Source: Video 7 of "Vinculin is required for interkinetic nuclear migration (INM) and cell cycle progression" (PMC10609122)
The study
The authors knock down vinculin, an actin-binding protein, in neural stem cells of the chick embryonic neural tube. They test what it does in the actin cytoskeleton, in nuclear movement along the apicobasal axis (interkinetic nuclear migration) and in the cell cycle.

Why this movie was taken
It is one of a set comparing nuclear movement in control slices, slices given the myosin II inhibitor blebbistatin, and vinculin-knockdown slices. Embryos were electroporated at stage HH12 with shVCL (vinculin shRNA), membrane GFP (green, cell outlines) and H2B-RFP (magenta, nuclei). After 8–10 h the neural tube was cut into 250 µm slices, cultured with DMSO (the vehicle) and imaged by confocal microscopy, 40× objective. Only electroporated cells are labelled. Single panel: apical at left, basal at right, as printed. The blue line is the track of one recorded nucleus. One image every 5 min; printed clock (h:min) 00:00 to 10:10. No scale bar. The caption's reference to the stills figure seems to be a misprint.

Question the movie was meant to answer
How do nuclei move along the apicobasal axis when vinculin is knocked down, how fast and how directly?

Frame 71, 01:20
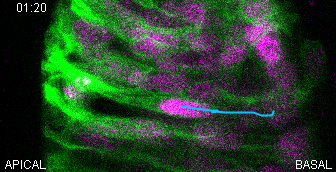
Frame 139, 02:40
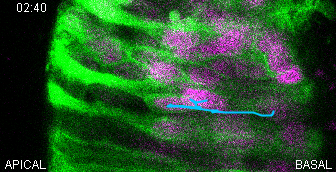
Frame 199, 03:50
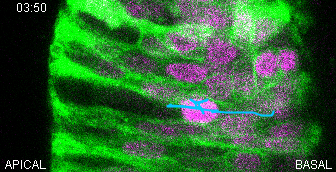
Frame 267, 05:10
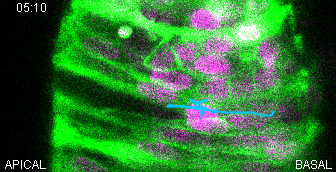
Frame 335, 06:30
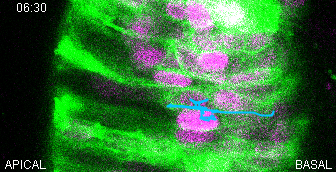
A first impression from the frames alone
Labelled nuclei largely leave the apical zone for hours while labelled mitoses are almost absent. Seen: early frames have brightly labelled nuclei near the lumen, whereas from about 02:00 to 07:45 the apical quarter is occupied mainly by membrane-GFP processes and dark columns, with nuclei grouped in mid and basal wall. Only one labelled mitosis is clear in ten hours. Established: a cycling pseudostratified epithelium should repeatedly send nuclei to the lumen. Inference: the knockdown population may have a long cycle, failed apical arrival, or a shift to differentiation; partial synchrony after electroporation is another option. Nuclei leaving the imaged plane could also produce this.

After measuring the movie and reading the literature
Apical emptying seen at one depth only
In one vinculin-knockdown slice the zone next to the lumen loses labelled nuclei for hours in the displayed movie, but a second movie of the same slice, showing different images at the same times, has more nuclei there at 62 of 67 time points, and the paper already reports the real basal shift and shortage of divisions.

Two tests that would settle this cannot be run: counting nuclei through the full stack, and repeating it in another knockdown slice. What follows concerns one slice.

In a pseudostratified neural tube nuclei must come to the lumen to divide. The first reader saw the lumen side of a vinculin-knockdown slice lose its labelled nuclei for hours. In this movie that is largely true: the apical quarter holds about five labelled nuclei per image until 01:55 and 2.4 from 02:00 to 07:35, a fall from 23-24% to 11.5% of nuclei (29). It is not complete; no whole-field image is without an apical nucleus (29), and dim ones are visible (19). One mitosis is clear (17).

Movie 4, presented as the opposite direction of migration, is the same slice with its clock 2 h 45 min ahead: some images share pixel noise and others differ (14, 16, 39). This permits a direct check. On the same tissue rows at 02:00-07:30, movie 7 has 0.96 apical nuclei per image (7.6%) and movie 4 has 2.99 (18.7%); movie 4 is higher at 62 of 67 times, equal at 4 and lower at 1. On the early, mostly shared images the method gives nearly equal counts (39). Thus most of the emptying belongs to the images shown in movie 7, not to the slice. That these are different optical sections chosen to follow the tracked nucleus is inference, supported by the 20-25 sections recorded per time point (34).

Some measurements go the other way. By red signal movie 4 also declines, 0.139 to 0.112, against 0.135 to 0.055 in movie 7 (39), so a smaller real decline is likely. At 00:55-01:55 movie 7 has slightly more apical nuclei than movie 4 (39), and movie 4 has its own early dip to 9% (22). Control V2 falls in count share from 24% to 14%, but its red share falls far less than movie 7's (29, 37); control V5 is steady for its 4 h (29). Hence the controls neither cleanly show nor exclude a knockdown-specific decline.

The real phenotype is already in the paper: a basal shift (median 70% against 52%), slow and poorly directed basal-to-apical migration, fewer mitoses and more cells in G2/M, with differentiation unchanged (21, 23, 24, 26, 38). Its slice rate, about 0.35%, applied to 22.7 nuclei in each of 123 images predicts about ten mitotic images; one mitosis of about eight images was seen (17, 26, 39). This is rough and not independent, since this slice may be among the two movies counted. The reader's long-cycle and failed-arrival ideas are the authors' conclusions; the cause of the part of the decline shared by both movies was not tested here.

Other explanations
1. Knockdown phenotype alone (G2 delay, slow basal-to-apical migration). For: Figs 3F, 5I, 6A''-C'', 7B-M (23, 24, 26, 38); part of the fall is shared by V4 (39). Against as full cause of the time course: V4 higher in 62 of 67 (39). As a contributor 0.5; alone 0.08. Cause of the shared part is untested.
2. Partial synchrony after electroporation. For: V2 also falls (29). Against: V4, same cells' neighbourhood, shows no comparable wave at the same times (39). Untested by cell-cycle marker. 0.08.
3. Shift to differentiation. Against: Sox2 and HuC/D fractions unchanged at 24 h (21, 23). 0.05.
4. Brightness and haze. Mean green rises 50 to 167, green saturation 1% to 18% (1). Red-only counts fall, but red also gets brighter basally, which lowers apical share without loss; absolute counts fall too (29). 0.1 as main cause.
5. Focus drift or slice deterioration. V2 falls and V3 ends dim (12, 22). Cannot be separated from section choice. 0.2 as contributor.

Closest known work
PMC10609122 (source, opened): same experiment; reports basal accumulation, slow basal-to-apical migration, fewer mitoses and G2 arrest. Left as new: only the comparison showing that V4 and V7 are one slice and differ in apical occupancy, a caution about the movie and not biology. PMC2791877 (opened, passages, 35): zebrafish retina; myosin II inhibition abolishes rapid apical migration; DNp150 nuclei start more basally yet still divide apically. Different tissue and perturbation. PMC4309187 (opened, passages, 36): review of nuclear migration in slices; TAG-1 loss gives the reverse, apical accumulation. PMC7538155 and PMC11659106: seen only in search results.

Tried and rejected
Low-threshold blob counting (18): marked noise, rejected; replaced by local-noise segmentation with a lumen check (22), red share and three thresholds (37), and a same-rows comparison (39). My earlier statement that the early bright apical nucleus persists in V4 rests on eye-tracking only: a bright apical nucleus is visible to V7-clock about 01:50, lost at about 01:55-02:00, and one is seen again from 02:05 (17, 22); identity is not proven. A second mitosis in V4 (flattened bright nucleus at 04:20-04:35) not accepted: no plate-to-anaphase sequence (22). Bright fragments in V7 at 01:15-01:45: mitosis, death or debris, unresolved. Control mitoses not systematically counted; V5 shows the tracked nucleus and at least one other condensed apical nucleus in 4 h (8).

